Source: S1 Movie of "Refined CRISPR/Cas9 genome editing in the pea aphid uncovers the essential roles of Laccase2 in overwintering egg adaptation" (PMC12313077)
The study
The authors disrupt Laccase2 (Lac2), which encodes a phenol oxidase known from other insects to act in cuticle tanning and hardening, and examine pea aphid (Acyrthosiphon pisum) eggs and later stages. One method is DIPA-CRISPR: Cas9 protein with guide RNA is injected into the body cavity of adult egg-laying females, so that the eggs they lay may be edited.

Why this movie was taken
It shows a first-instar nymph (a fundatrix, or stem mother) that came from an egg of a mother injected with Lac2-targeting Cas9, after winter-like diapause. It is a founder (G0) mosaic, so different parts of the body can carry different edits. One live animal is filmed in a single panel in ordinary light; there is no fluorescent marker and the colours are natural. No untreated control is in the frame. Frame interval, playback speed and scale are not stated, and no clock or scale bar is visible in the frames supplied.

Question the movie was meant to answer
What does the body surface of this nymph look like, and how do its body and legs move?

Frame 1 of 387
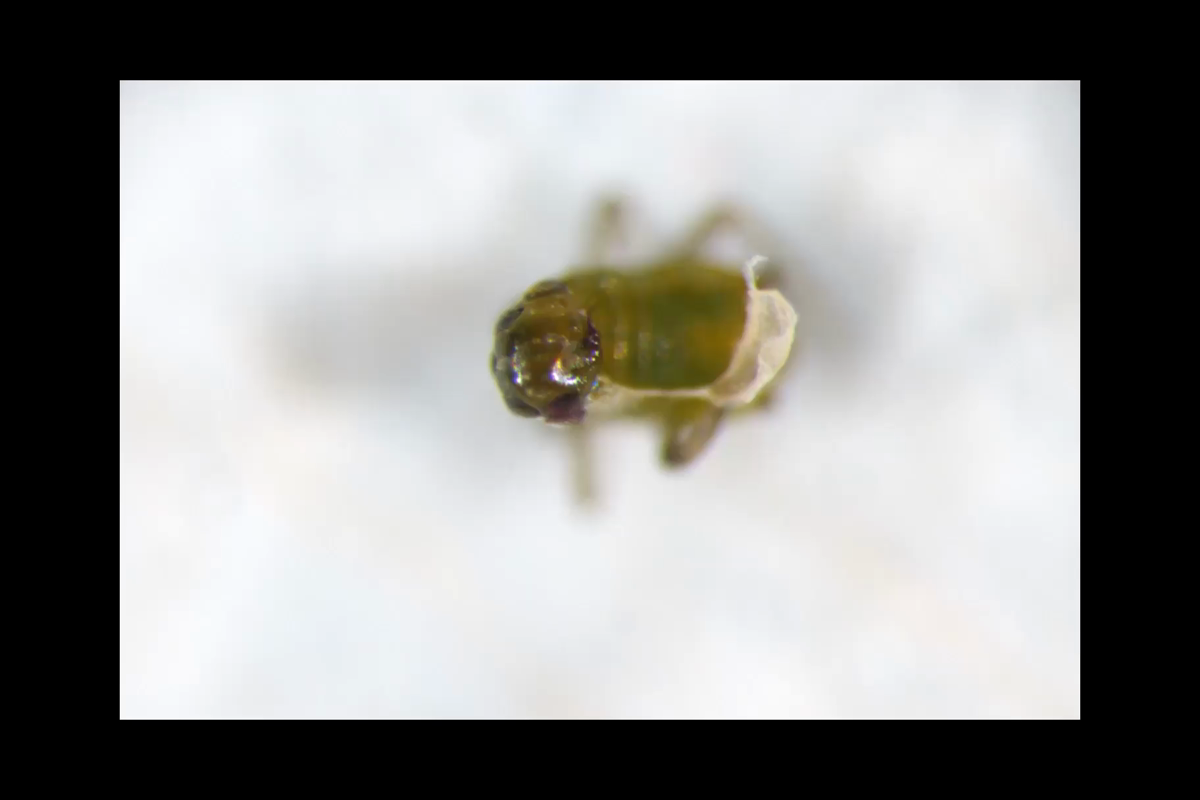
The nymph is a newly hatched stem mother whose shape, strength and movement depend on its cuticle, a chitin-protein layer secreted by the epidermis. In other insects, Laccase2 oxidises catechols in new cuticle to quinones, which crosslink its proteins, so the layer hardens and darkens. Stiff leg cuticle then gives the muscles something to pull against, while soft joints let it bend. The experiment asks what happens to surface and movement when Lac2 is disrupted. In a G0 mosaic, edited and unedited epidermal clones could lie side by side and tan their own cuticle differently.

At this moment the nymph has a glossy head with dark patches around its rim, next to a more translucent, segmented trunk whose colour probably comes largely from internal tissues. Some tanning has therefore probably occurred, but without a control I cannot say whether the paler trunk is a Lac2 effect or normal regional variation. A thin, pale, wrinkled sheet cups the rear and runs along one flank. It is probably an embryonic cuticle or egg covering not fully shed, though loosened body cuticle is possible. Several legs project from the body, mostly out of focus; one frame cannot show whether they move or bear weight.

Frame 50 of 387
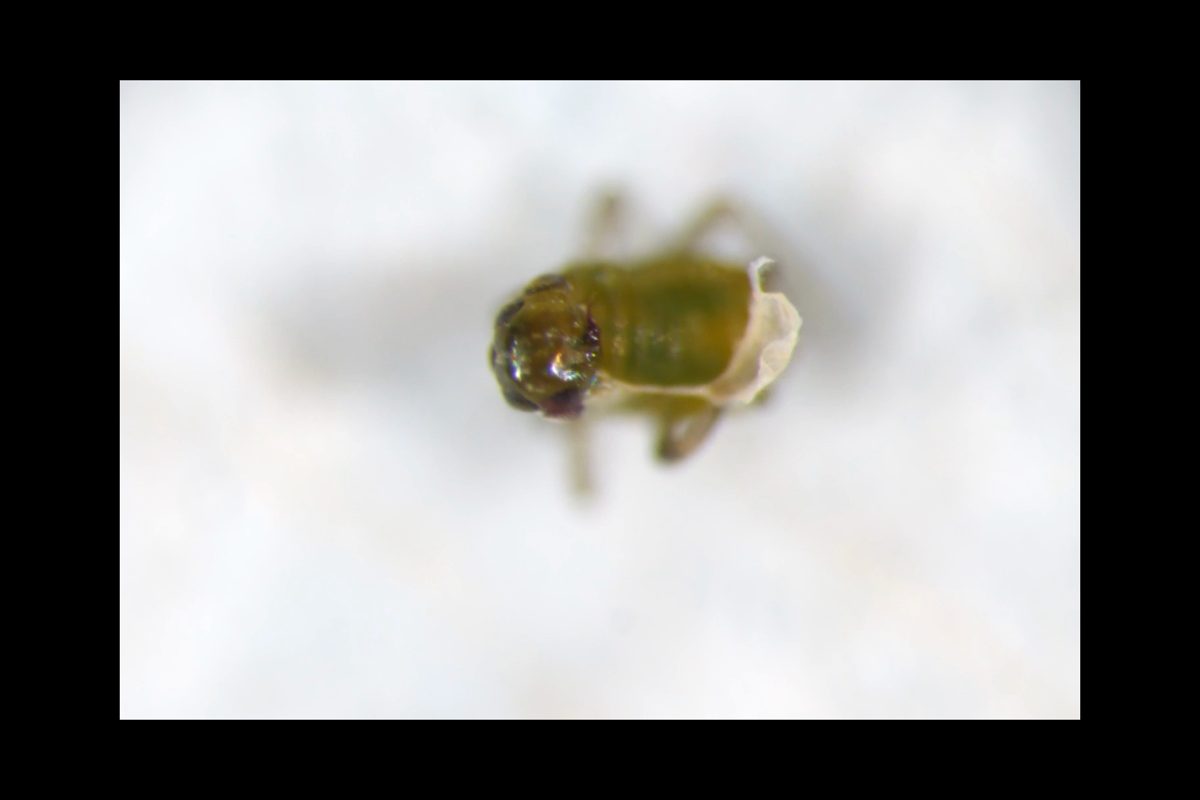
The nymph is alive and rocks its body back and forth over the ground without stepping. Head and trunk slide tailward together by about a tenth of the body length (frame 23), nearly return by frame 31, slide back about half as far by frame 39, and are close to the start at frame 50. With the largest swing the head turns about five degrees toward the flank with the exposed hind leg. The ground stays still, so this is neither camera nor support drift.

The legs do not share the motion equally. The opposite knees barely move, while both near-side legs travel with the body almost as far as the head. The nymph probably swings about its opposite legs and carries the near ones along, using muscles at the leg bases; air movement or a touch could also rock it. The legs visibly move at their bases, but that does not measure how stiff their cuticle is.

The pale sheet rides with the abdomen and stays wrapped around the rear, so it is attached. Surface tone and gloss do not progress. The purplish patch at the side of the head may be a compound eye, whose darkness comes from screening pigment and so says little about Lac2-dependent tanning.

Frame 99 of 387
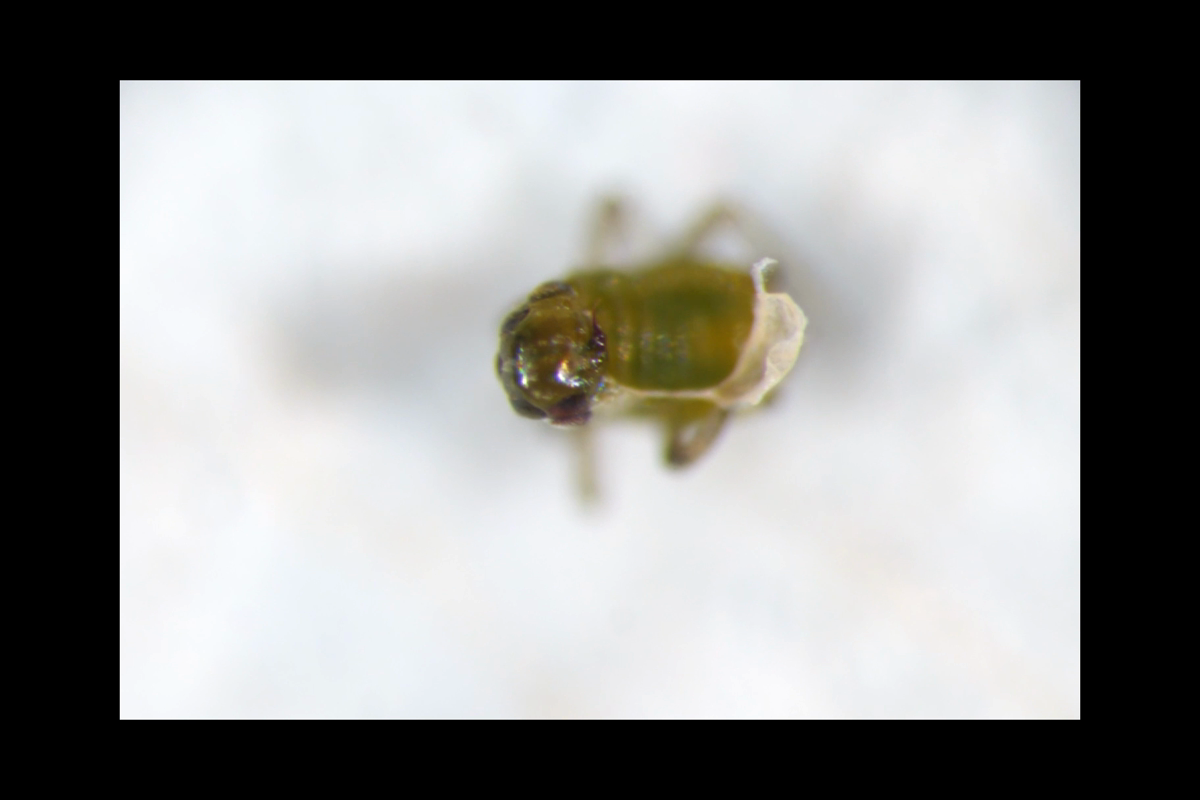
The nymph keeps rocking in place and takes no step. After a small sway near frame 60, its head and trunk slide tailward by about a tenth of the body length at frame 76, partly return, slide back again at frame 88, and settle near the start by frame 99. The body also turns a few degrees to and fro. The ground does not move with it.

Again the opposite knees shift much less than the trunk, while the near-side legs follow it for about two-thirds of the way. A swing that is repeated, irregular and unequal between the two sides is what leg-base muscles would produce if the opposite legs hold their place and the near ones do not push. Air movement is not excluded. No leg lifts and swings forward to a new position, so the effort, if that is what it is, gains no ground.

Holding bent legs does not show that their cuticle is stiff, since muscle tone and haemolymph pressure could keep the pose, and failure to step is not yet evidence of a Lac2 defect. The pale sheet neither slides back nor tears, and head and trunk show no darkening.

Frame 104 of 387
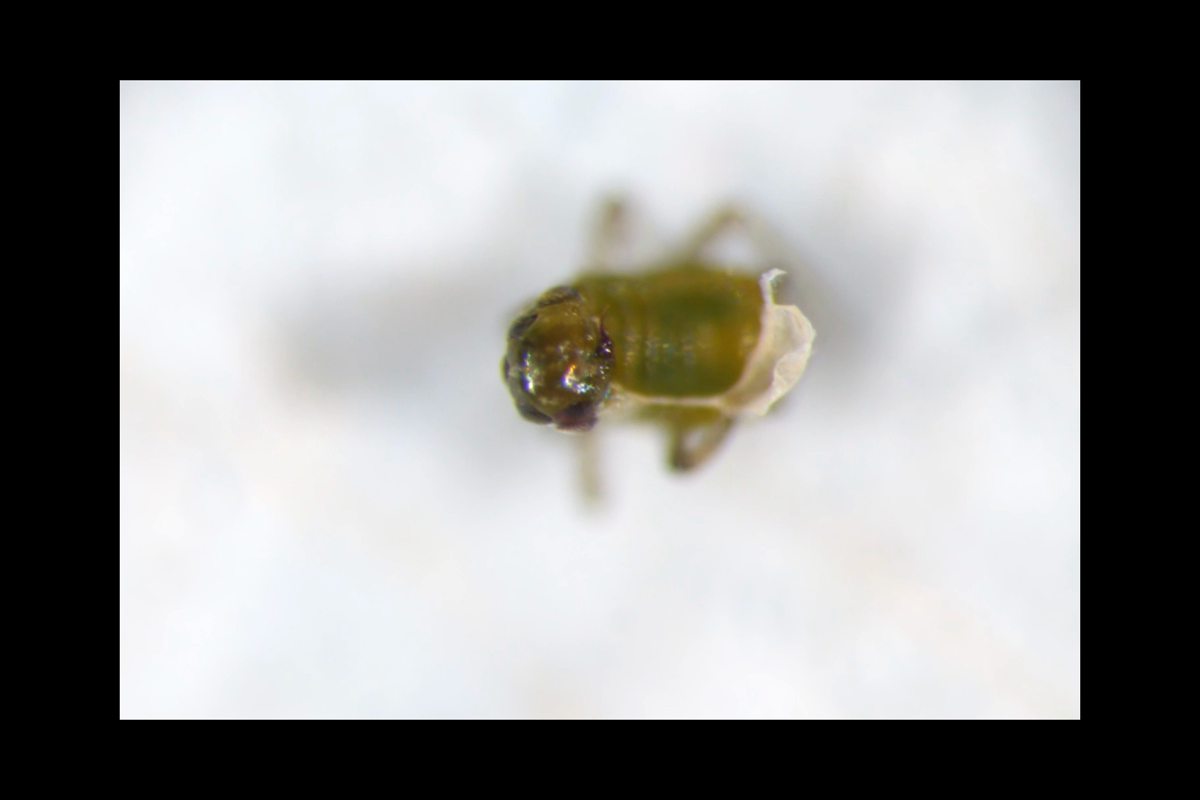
The nymph begins another small sway: trunk and head shift slightly tailward and toward the flank with the exposed hind leg, by about two to three per cent of the body length, with the rear moving a little farther than the head. Both hind knees follow part of the way, while the two front knees lag. The ground stays still, so the body moves over its front legs as in the larger swings before. Most of the sway comes first, and then the body nearly settles without springing back.

Leg muscles probably caused a small change in joint angles, letting the trunk swing about the front limbs. A passive lean from air movement remains possible, since no leg visibly lifts or drives the motion. The sway suggests that some leg joints can yield, but it does not measure cuticle stiffness or reveal a Lac2 defect.

The pale sheet swings with the abdomen without loosening, and the head and trunk show no further tanning.

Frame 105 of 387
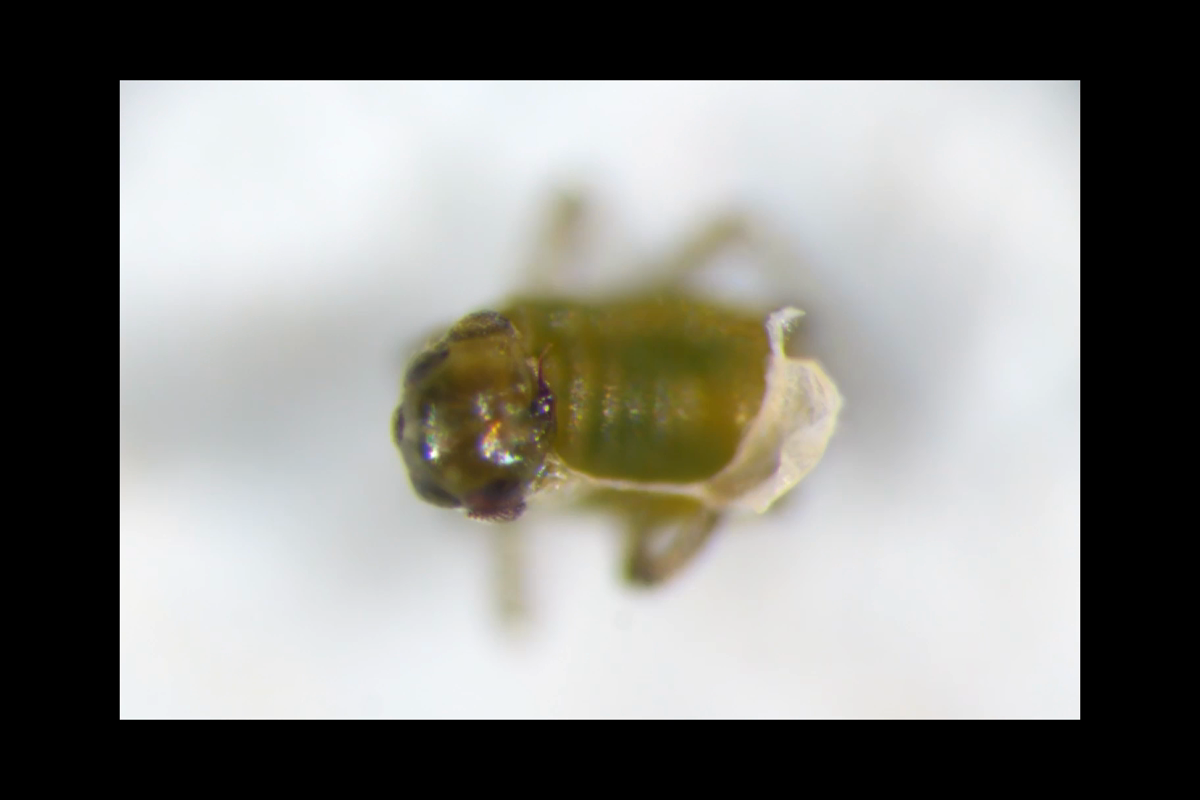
The nymph does nothing new here: a one-frame jump in magnification enlarges head, trunk, legs and sheet together, by roughly two-fifths, while every leg keeps its pose. It is neither growth nor swelling, and gives no evidence about muscle or cuticle strength.

The closer view does clarify some anatomy. The purplish patch at the side of the head has a beaded rim like the facets of a compound eye, which strengthens that earlier reading and makes its darkness a poor measure of Lac2 activity. The pale sheet runs forward along the flank to crinkled material just behind the head, which fits an embryonic cuticle or egg covering incompletely slipped off toward the rear. A dark, tapering spur sits at the back of the head; it may be a tanned piece of that covering, perhaps the egg burster, or a fold of body cuticle. The head still looks darker than the segmented trunk, but sharp tanned and untanned clones are not evident.

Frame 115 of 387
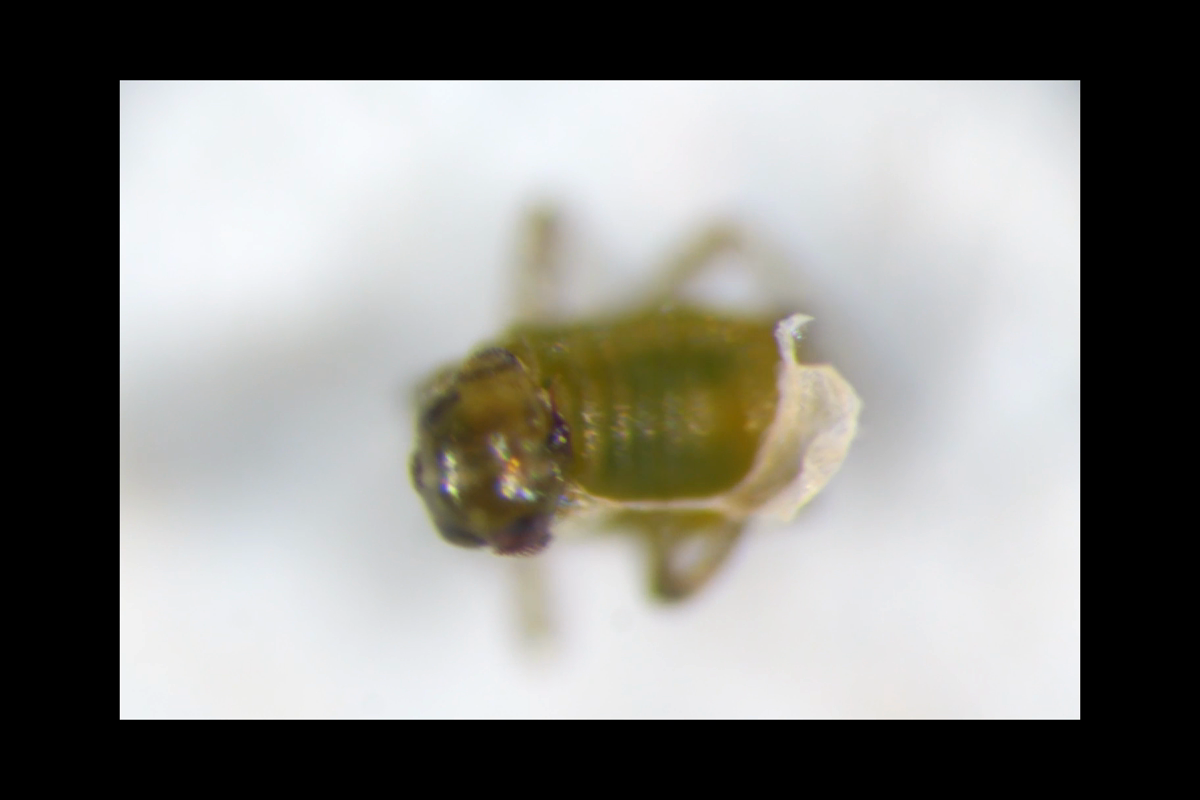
The nymph rocks back and turns about five degrees, its head swinging toward the flank with the exposed hind leg, without walking. Its trunk slides tailward by about three per cent of the body length, and the near-side legs go tailward with it, roughly as one piece with the trunk. The opposite front knee does the reverse and moves headward, much farther than the turn alone would carry it, so that leg swings forward on the trunk until it points nearly straight out.

The ground keeps its place, so neither the camera nor the support rotated. Because one leg changes its angle to the body while the others largely ride along, this is the same sway as before and not a rigid pivot. Leg-base muscles probably drive it, although air movement or a touch could push the body over loosely held legs.

A mobile leg base and knees that keep their bend do not show whether the leg cuticle is hardened. The pale sheet stays attached to the rear and turns with the abdomen, and the head and trunk show no new tanning.

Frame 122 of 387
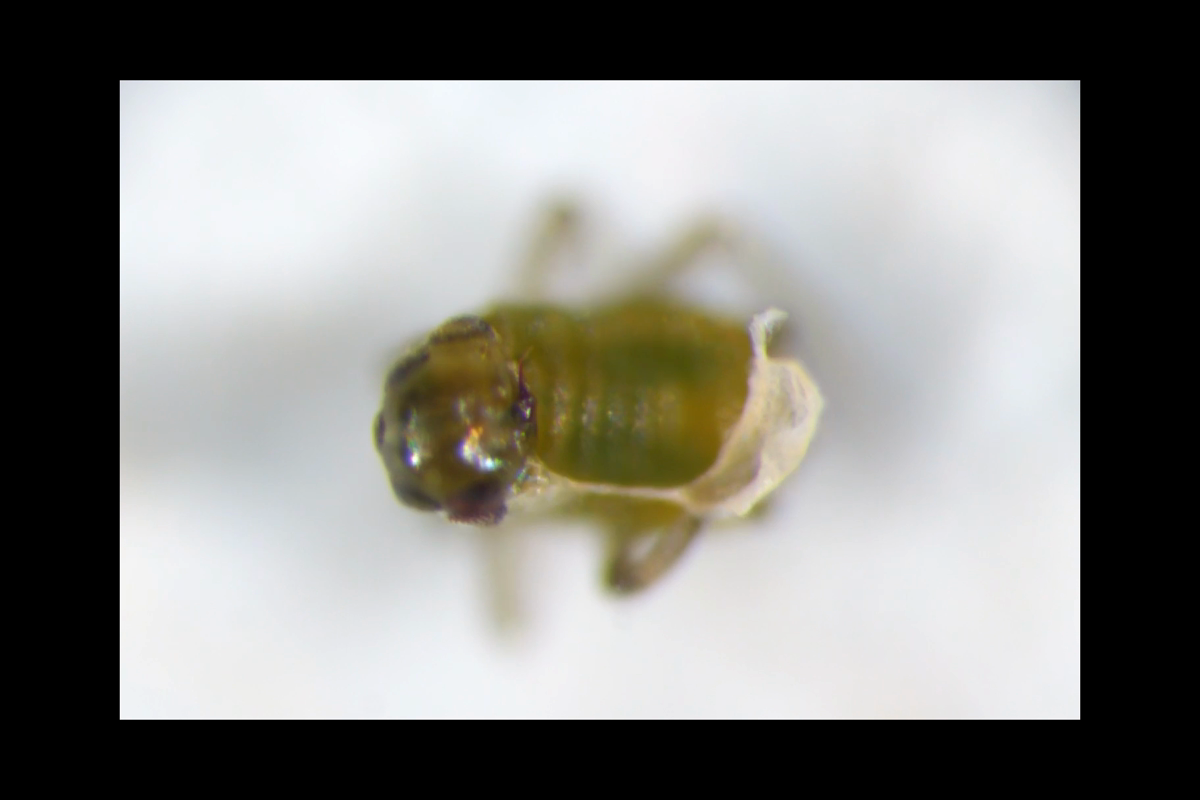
The nymph now moves its body forward over its legs and turns back, its head swinging about five degrees away from the flank with the exposed hind leg. The advance is gradual and reaches about seven per cent of the body length, while most of the head swing comes at the end. The front leg on the opposite flank, which pointed straight out, now slants toward the rear: its knee moves tailward while the trunk goes headward. This reverses the backward sway just before, so the two form one cycle of rocking.

In a walking insect, a supporting leg sweeps backward relative to the body as it pushes the animal forward. Muscles at the leg base could be doing that here, but the leg's foot is not in view, so whether it grips is unknown, and a passive forward sway remains possible. The near-side legs travel forward with the body and stay bent, so they are carried and are not seen to push, and no stepping cycle follows. The leg base is evidently mobile, which says little about cuticle hardness or Lac2. The pale sheet stays attached at the rear.

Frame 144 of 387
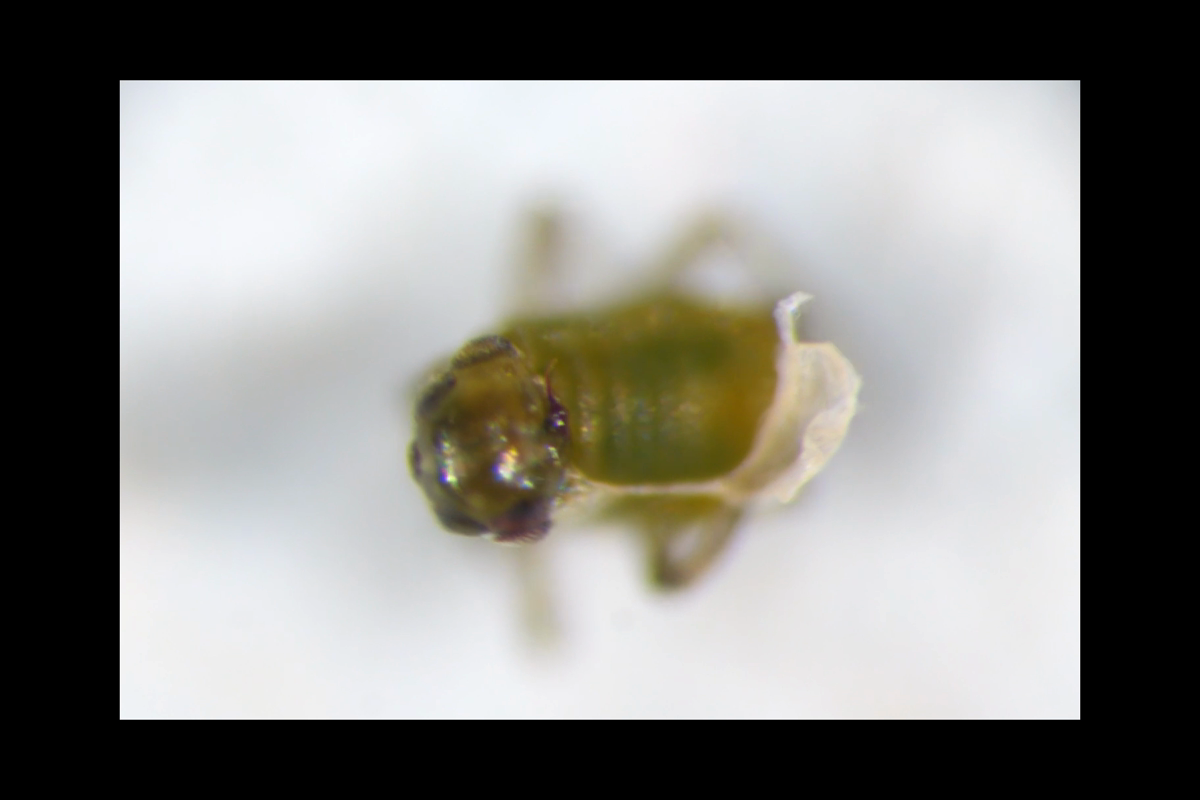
The nymph rocks back over its legs instead of following its forward move with a step. Its body slides tailward while the head turns about five degrees toward the flank with the exposed hind leg, then fully reverses by frame 135, with the last part of the return in a single quick jerk, and then sways back again a little farther. The opposite front leg swings forward relative to the trunk with each backward sway, by more than the turn explains, and ends nearly at right angles to the body. The hind leg behind it shifts only slightly, while the bent hind leg on the near flank travels with the abdomen.

The ground stays still and the legs move unequally, so camera or support drift does not explain this. Leg-base muscles probably drive the rocking, but a push from outside could look similar. The reversal weakens the idea that the preceding forward move was a propulsive stroke: it gained no lasting ground. Mobile joints do not reveal whether Lac2 loss weakened the leg cuticle. The pale sheet stays attached, and no further tanning is visible.

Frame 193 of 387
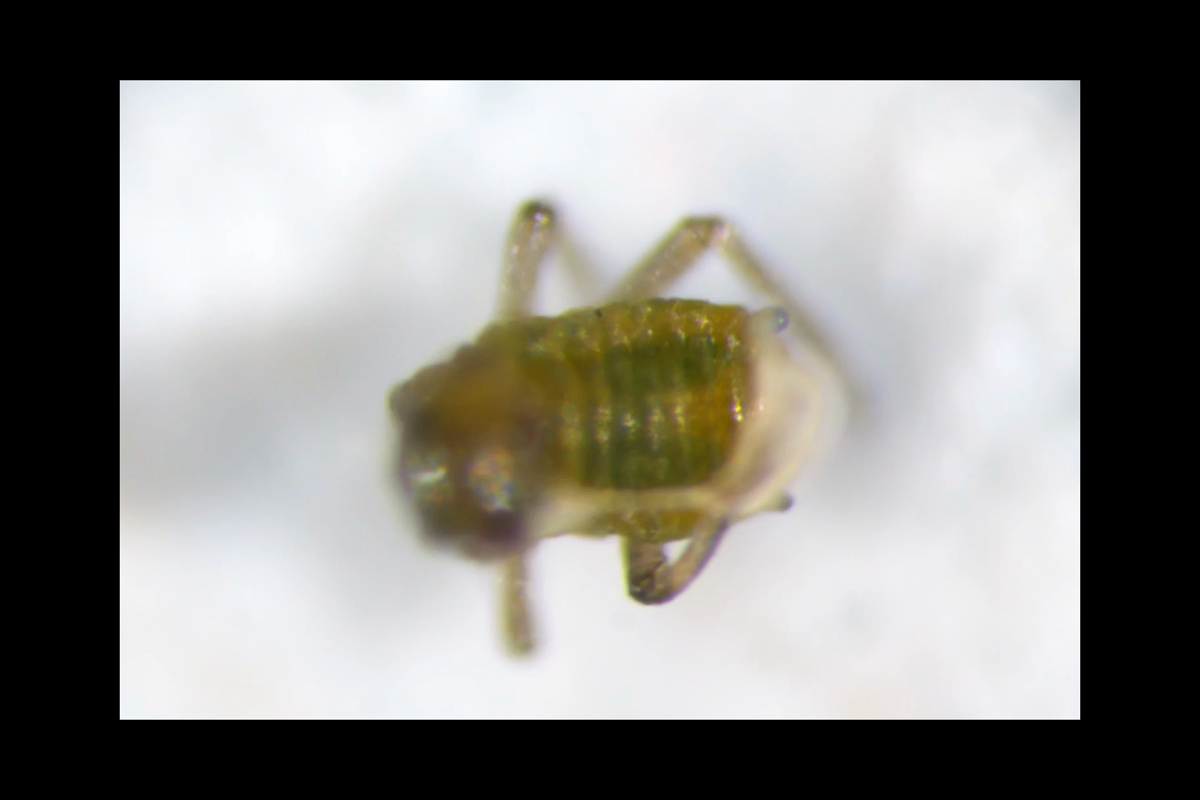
The nymph keeps rocking through this interval without a step. Its body goes headward, tailward, headward and tailward again, peaking near frames 160 and 171, in swings of roughly four to seven per cent of the body length, and ends slightly headward of where it began. The opposite knees move less than the trunk in most swings, while the near-side legs ride with it. Focus also passes from the head down to the trunk and legs, so the emerging ridges are not a contraction and the fading head is not losing pigment.

The deeper view shows that the blunt outer end of the opposite front leg is its knee, with a thinner segment folding back below. The knees lie below the head, with the lower segments descending out of focus, so the legs may hold the body up, but load-bearing is unseen.

The trunk cuticle is pleated and glossy between segments. The legs are pale with darker knees. The near hind leg differs from its partner: its knee is dark and creased, and its lower segment bows back toward the pale sheet. That could reflect mosaic tanning, a leg held or deformed by the sheet, or viewing angle. Small dark-tipped projections on each side of the rear are probably cornicles. The sheet remains attached.

